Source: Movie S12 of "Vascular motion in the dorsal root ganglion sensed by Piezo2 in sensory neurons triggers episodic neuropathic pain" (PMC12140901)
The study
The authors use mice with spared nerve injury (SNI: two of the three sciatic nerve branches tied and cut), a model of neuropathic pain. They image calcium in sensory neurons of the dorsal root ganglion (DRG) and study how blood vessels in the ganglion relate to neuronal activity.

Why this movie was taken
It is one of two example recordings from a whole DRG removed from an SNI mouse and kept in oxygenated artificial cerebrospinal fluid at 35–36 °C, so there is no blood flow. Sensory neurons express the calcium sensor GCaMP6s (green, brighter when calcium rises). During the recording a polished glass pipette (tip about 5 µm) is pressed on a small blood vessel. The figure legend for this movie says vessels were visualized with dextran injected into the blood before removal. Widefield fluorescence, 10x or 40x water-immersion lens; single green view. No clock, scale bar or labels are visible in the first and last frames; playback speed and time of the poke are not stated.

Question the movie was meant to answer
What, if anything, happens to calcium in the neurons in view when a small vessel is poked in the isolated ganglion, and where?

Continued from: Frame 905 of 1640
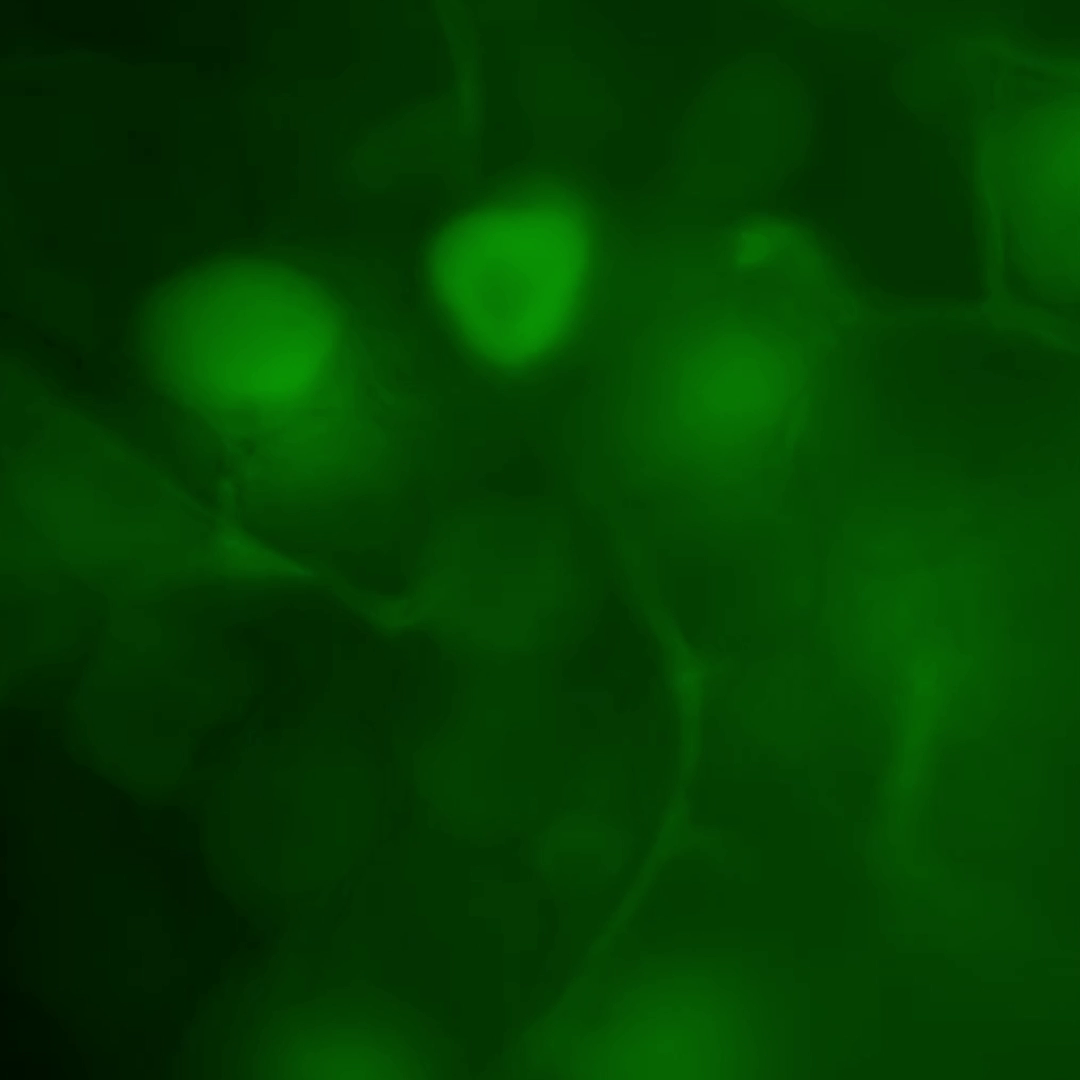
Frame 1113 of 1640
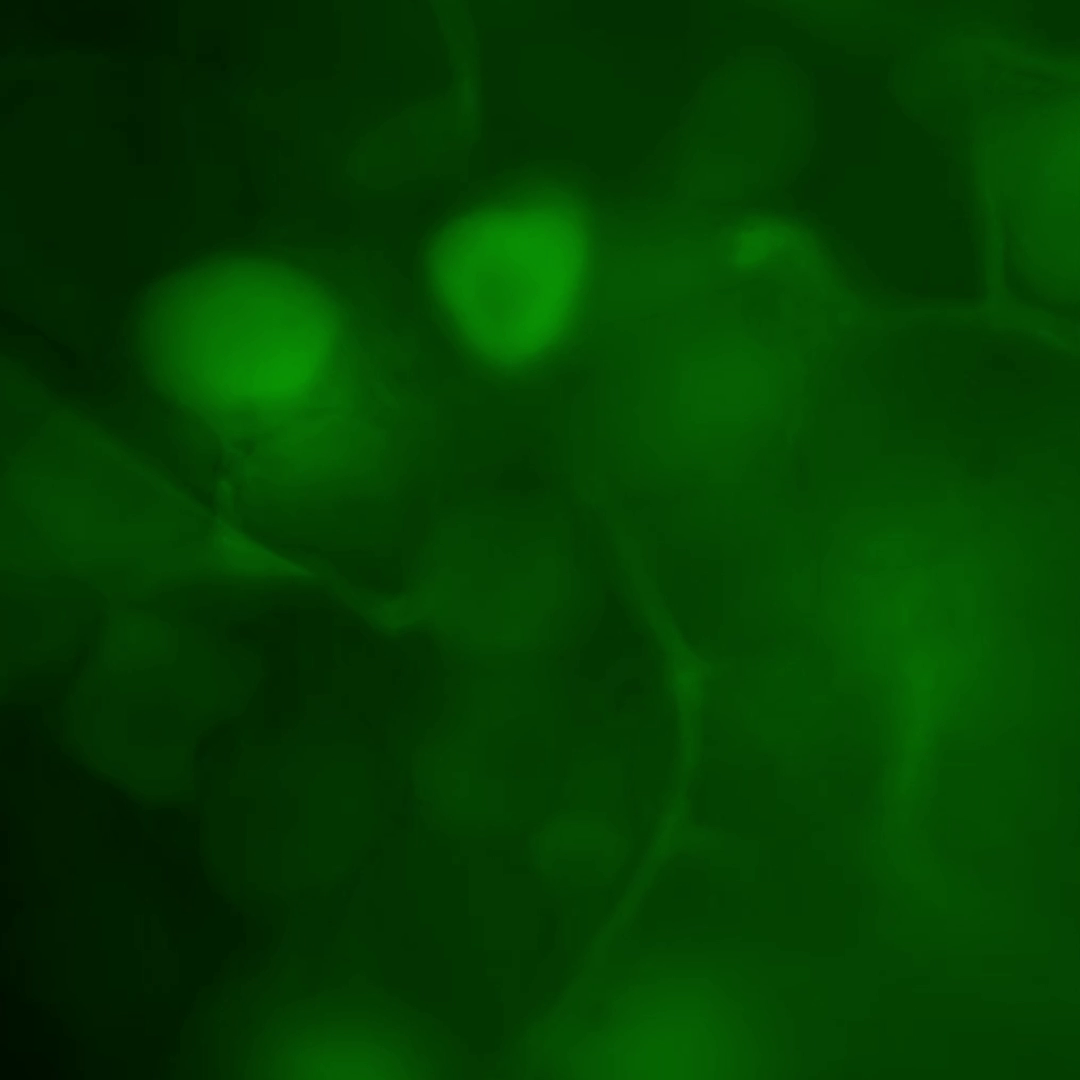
The neurons now diverge: some clear part of their calcium while others stay loaded or rise again. The blurred, deeper neuron holds its high GCaMP6s signal for the first part of the interval, then loses about half of its rise and settles at that intermediate level, as if firing or calcium entry slowed without stopping. The distant edge soma also dims modestly. The triangular soma stays on its plateau throughout, and the bright neuron keeps its level, so both probably still have sustained drive or slow clearance, although a saturated sensor could hide some decline.

The diffuse glow around the farther vessel fades, then returns to at least its first level while the blurred neuron is recovering. If it comes from one deep soma, that cell is probably responding a second time. The vessels keep their shape, with no visible new push, so neither refocusing nor fresh pressing explains these opposite changes. Repeated activity could reflect lingering excitation after the poke or spontaneous firing in injured ganglion. The large neuron touching the poked vessel remains near rest.

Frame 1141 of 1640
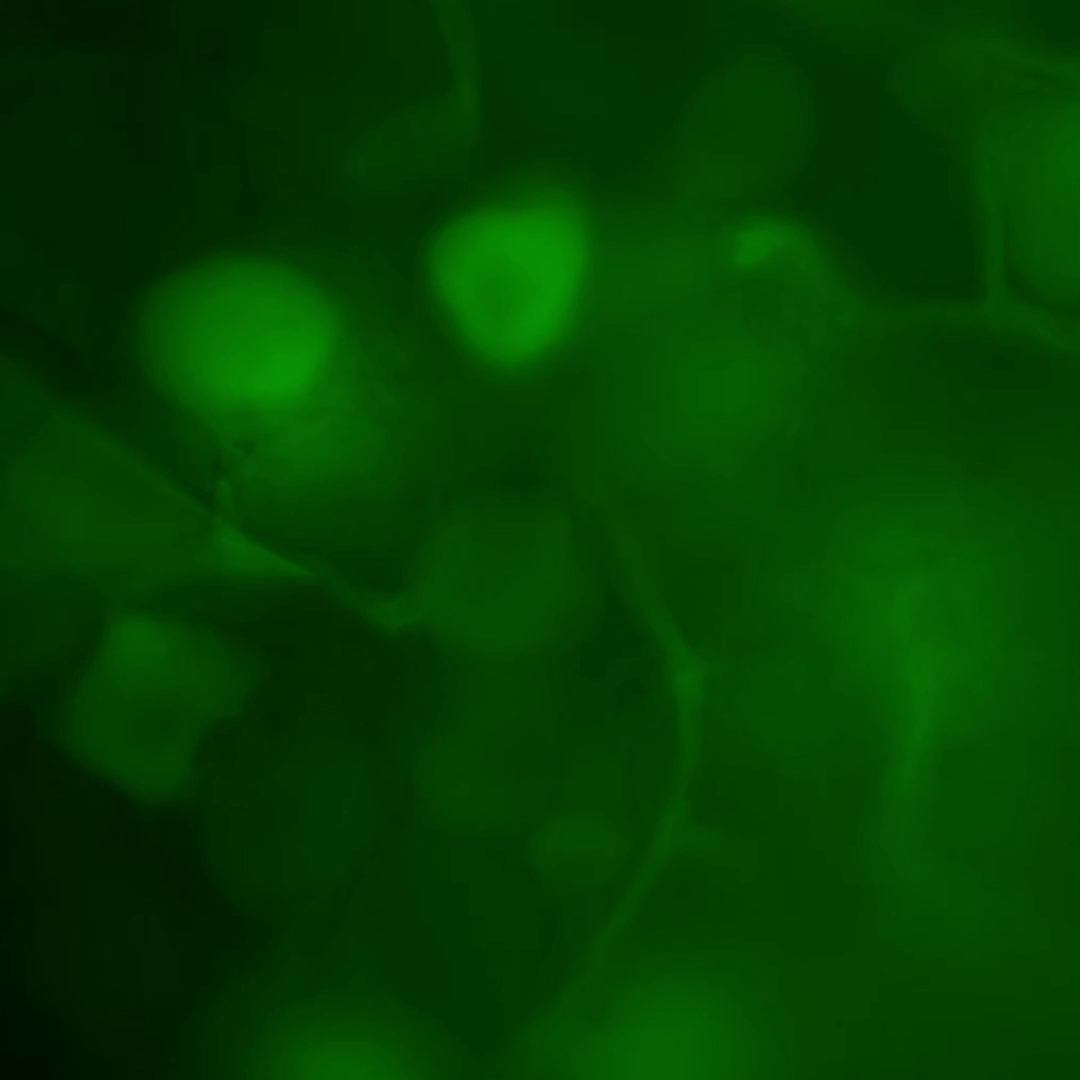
A previously silent neuron close to the pipette, on the opposite side of the poked vessel from the bright neuron, now fires its own calcium transient. Its GCaMP6s signal is barely visible at first, jumps within a few frames across the whole soma around a darker, probably nuclear, centre, then slowly declines but stays above its start. That fast rise and slow decay suit a short spike burst, with calcium entering through voltage-gated channels and then being pumped out. The vessel and pipette wall do not change, so neither refocusing nor a visible new push explains it.

The filled soma has concave sides where it fits against neighbouring cells, and the adjacent large soma stays dark, so the response is cell-specific rather than a local flood of calcium. This cell lies nearer the tip than several earlier responders, which further weakens a simple outward wave. Delayed excitation or spontaneous firing in injured ganglion both remain possible. The large neuron touching the vessel may brighten very slightly, while the triangular soma keeps its plateau.

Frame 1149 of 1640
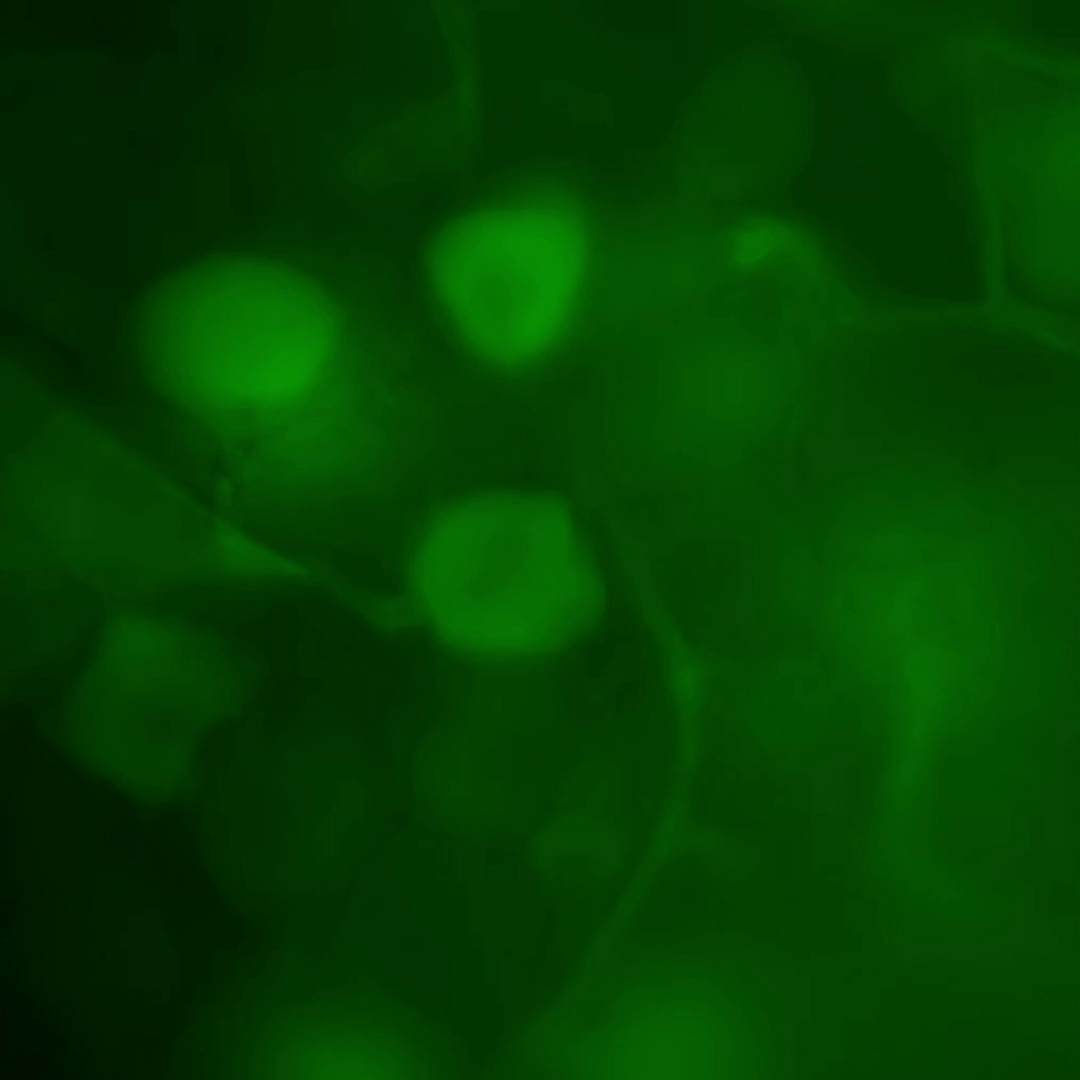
The large neuron touching the poked vessel fires again, its second strong calcium transient after a long rest. Its GCaMP6s signal climbs within a few frames, rising fastest midway and slowing by the end, in a broad cytoplasmic ring around a darker centre, probably the sensor-poor nucleus. Such a rapid rise throughout the cell suits a spike burst opening voltage-gated calcium channels, perhaps with store release adding to it. The vessels and pipette wall stay put, so neither refocusing nor a visible new push explains it.

The neuron on the pipette's other side, which fired just before, is still dimming as it clears its calcium. Two cells beside the same vessel therefore respond in close succession, which could mean a shared local trigger, coupling through satellite glia, or chance overlap of spontaneous firing. The repeat shows that this cell remains excitable well after the clearest push, but not that the push caused this burst. The triangular soma keeps its plateau, and the bright neuron holds steady.

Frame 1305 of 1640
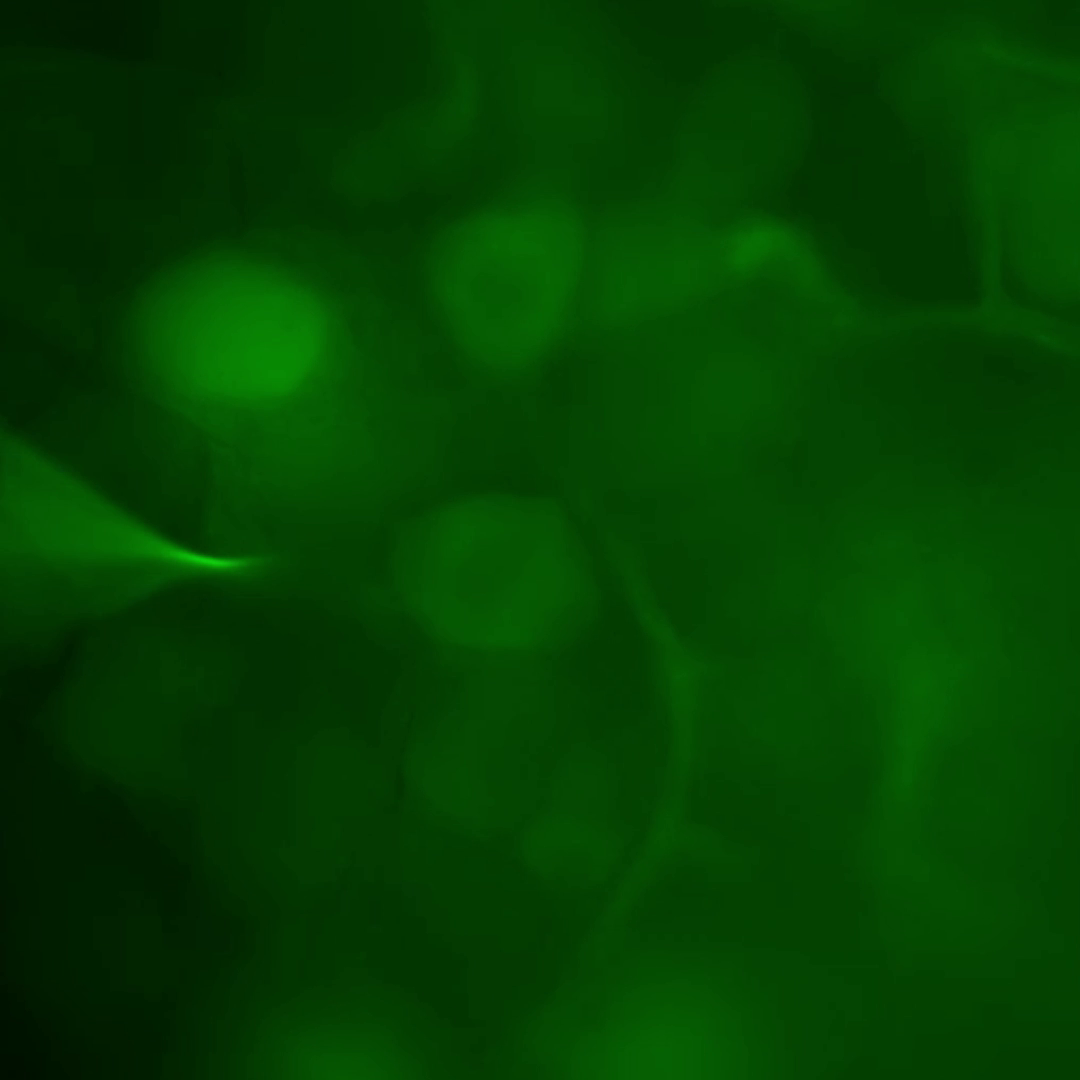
The neurons clear much of their calcium before the pipette again presses the vessel hard, and this push has not evoked a clear response while held. The large neuron touching the vessel falls quickly from its second transient, but settles on a level clearly above its earlier rest, so some calcium load or low-rate firing probably persists. The triangular soma at last leaves its long plateau and declines more gradually, losing over half of its rise. Both declines begin before the push, so defocus cannot explain them. The triangular cell's recovery shows that its load was at least partly reversible, and argues against lasting calcium overload from damage. In contrast, a deep soma beyond it, beside another vessel, climbs steadily.

A broad haze also brightens over the cells on the pipette's other side just before the push. Because neighbouring somata rise with it, it is not a transient of one neuron.

The tip then begins to glow and brightens strongly, while the target vessel fades almost completely and distant vessels change less. That suggests local compression or tissue pushed out of focus. The large neuron holds level through the push and looks only slightly brighter at the very end. Because the first clear push was followed by delayed firing, early silence does not rule one out.

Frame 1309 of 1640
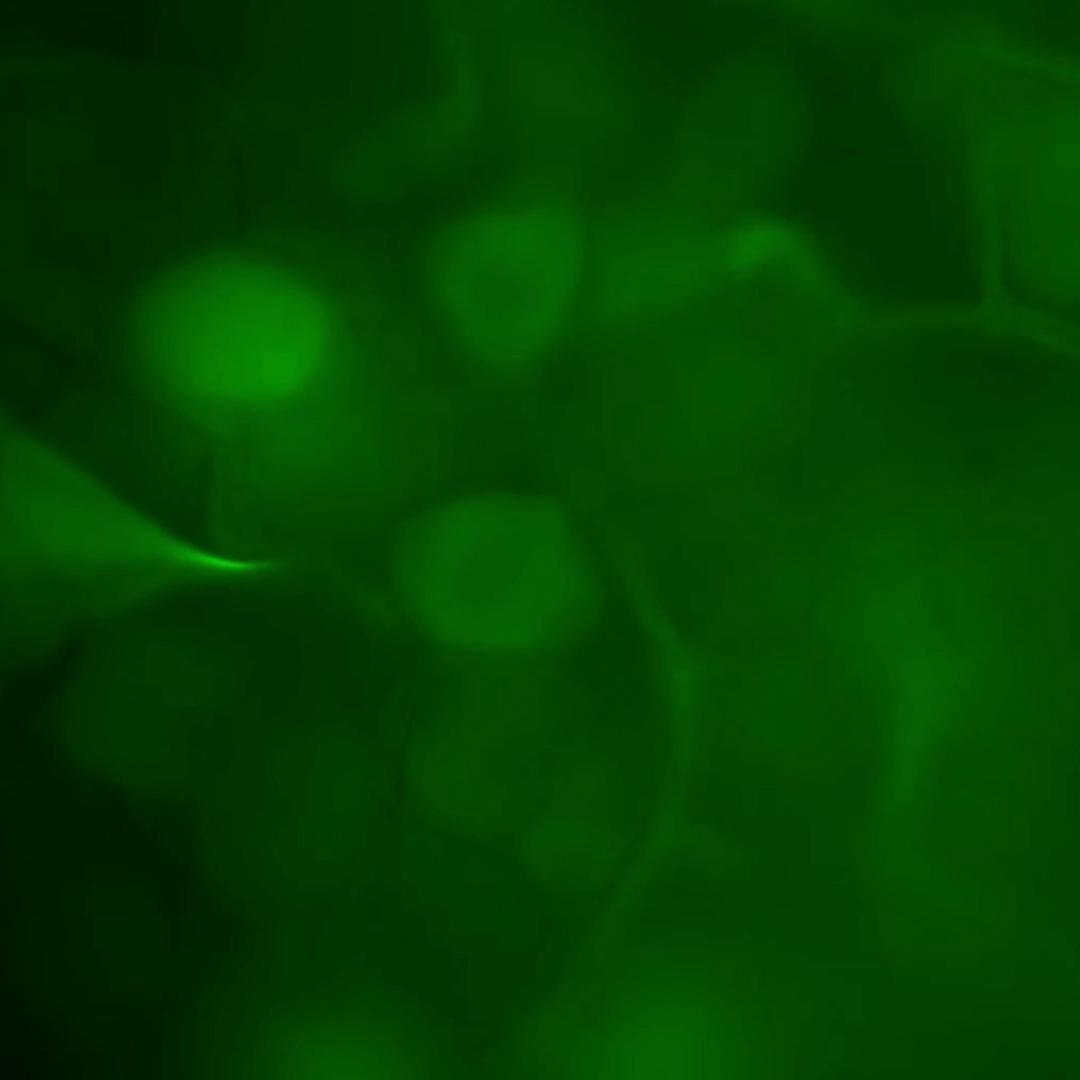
The large neuron touching the poked vessel is raising its calcium again, and it does so just as the pipette starts to ease off. Its GCaMP6s signal increases within a few frames across the whole soma and its dark centre fills in, continuing the slight brightening at the end of the push. The triangular soma and the bright neuron hold nearly steady, so the change is largely confined to this cell.

The tip still glows but is straightening and slipping back toward where it lay before the push, and the vessel at the neuron's near edge and the side branch are beginning to return, so the force is probably falling. Refocusing is not enough to explain the rise, because this cell did not dim when the push began.

A rise this close to release would suit stretch-gated channels or membrane tension answering the change in force, or spiking triggered as the tissue springs back, rather than the long delay after the first clear push. This cell also fired before this push, so spontaneous activity remains possible.

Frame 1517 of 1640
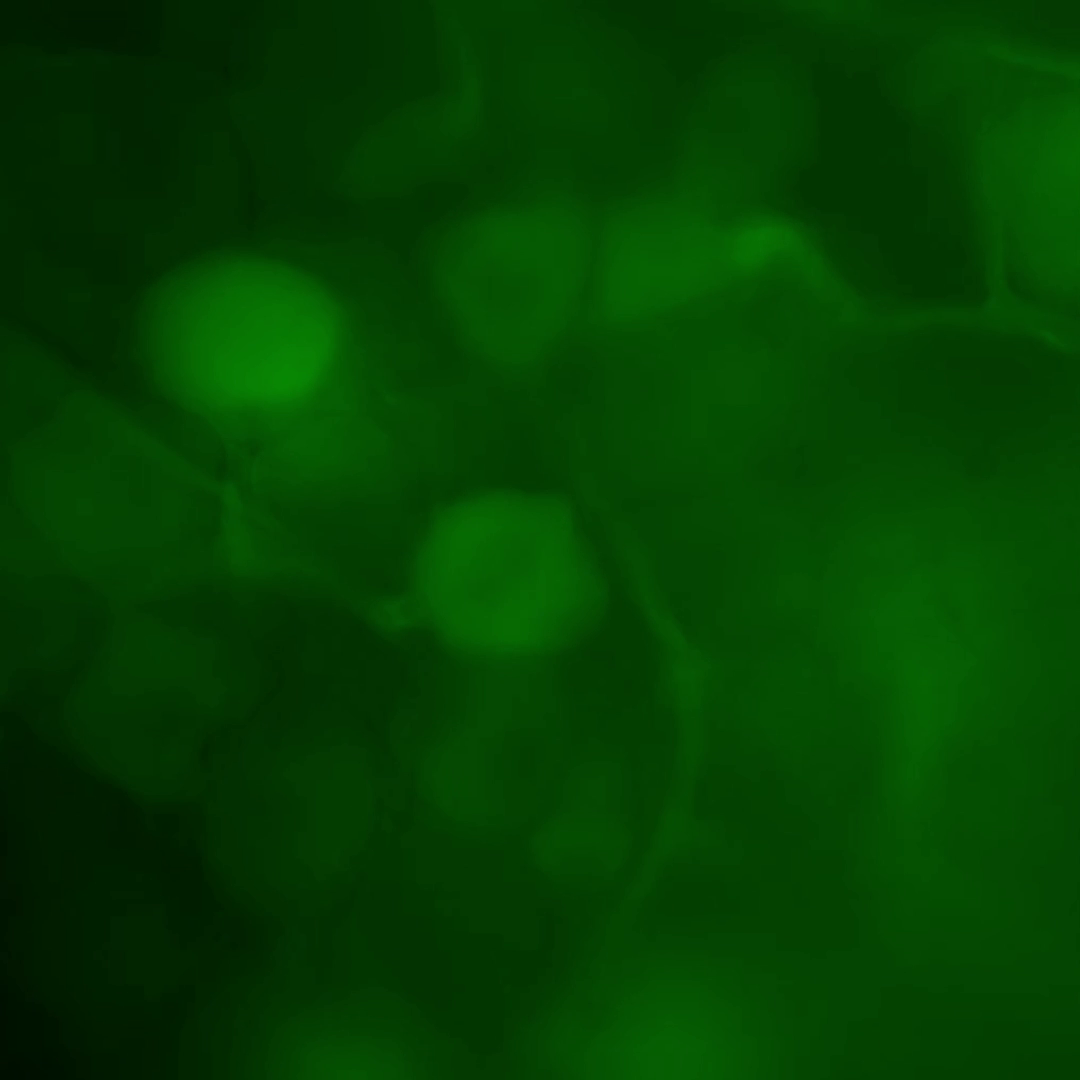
The large neuron touching the poked vessel completes a short calcium transient as the pipette lifts, then begins a second, slower rise near the end. Its GCaMP6s signal peaks within a few frames of the start, while the tip glow fades and the vessel returns, then declines to a level still above that before the push. Much later it climbs again across the whole soma as the vessel beside it holds steady. The first rise is tied closely to release; the second could be a delayed response, as after the first clear push, though this cell's earlier burst between pushes keeps spontaneous firing possible.

Soon after release the neuron on the pipette's other side also fires: its whole soma brightens around its dark nucleus in a few frames, then decays, while the adjacent large soma stays level, so this is a cell-specific response and not restored focus. The triangular soma keeps slowly clearing its calcium. A wedge-shaped neuron between it and the hooked vessel gains signal gradually and shows a crisp border, and the distant edge soma brightens late.

The vessel's side branch looks broader and the segment toward the large neuron faint, perhaps residual deformation; no clear dextran leak is visible.

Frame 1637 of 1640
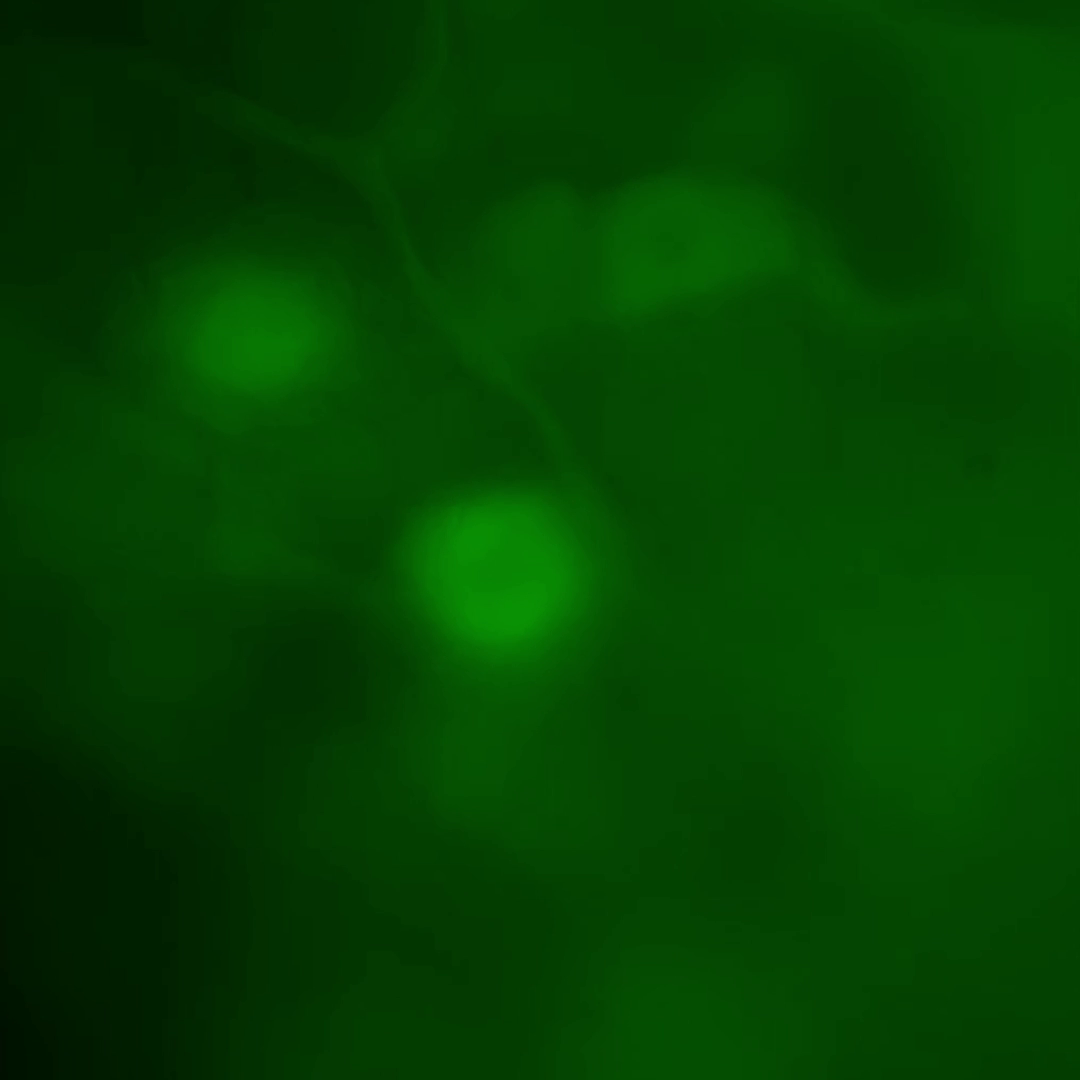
The large neuron touching the poked vessel reaches its highest calcium of the recording. Its GCaMP6s signal climbs through the first part of the interval, to about twice its level at the start of the movie, in a broad ring around a darker centre. Its border, the vessel and the bright neuron hold steady meanwhile, so this rise is real. It begins long after the last push was released, which suggests a delayed burst or sustained calcium entry rather than immediate stretch-gated entry.

The plane of focus then shifts: the bright neuron blurs, the target vessel disappears and the upper long vessel emerges. The pipette tip glows, then vanishes, probably because it is withdrawn. This glow comes with field-wide defocus, so it does not show another push, unlike the earlier glows that came with mainly local fading of the target vessel. The large neuron stays bright despite the blur, so its calcium probably remains high; changes elsewhere cannot be read.

Overall, this cell fired after both clear pushes, and again as the second was released, but also once between them, and distant cells joined. Poking may excite neurons near and far, but spontaneous firing is not excluded.

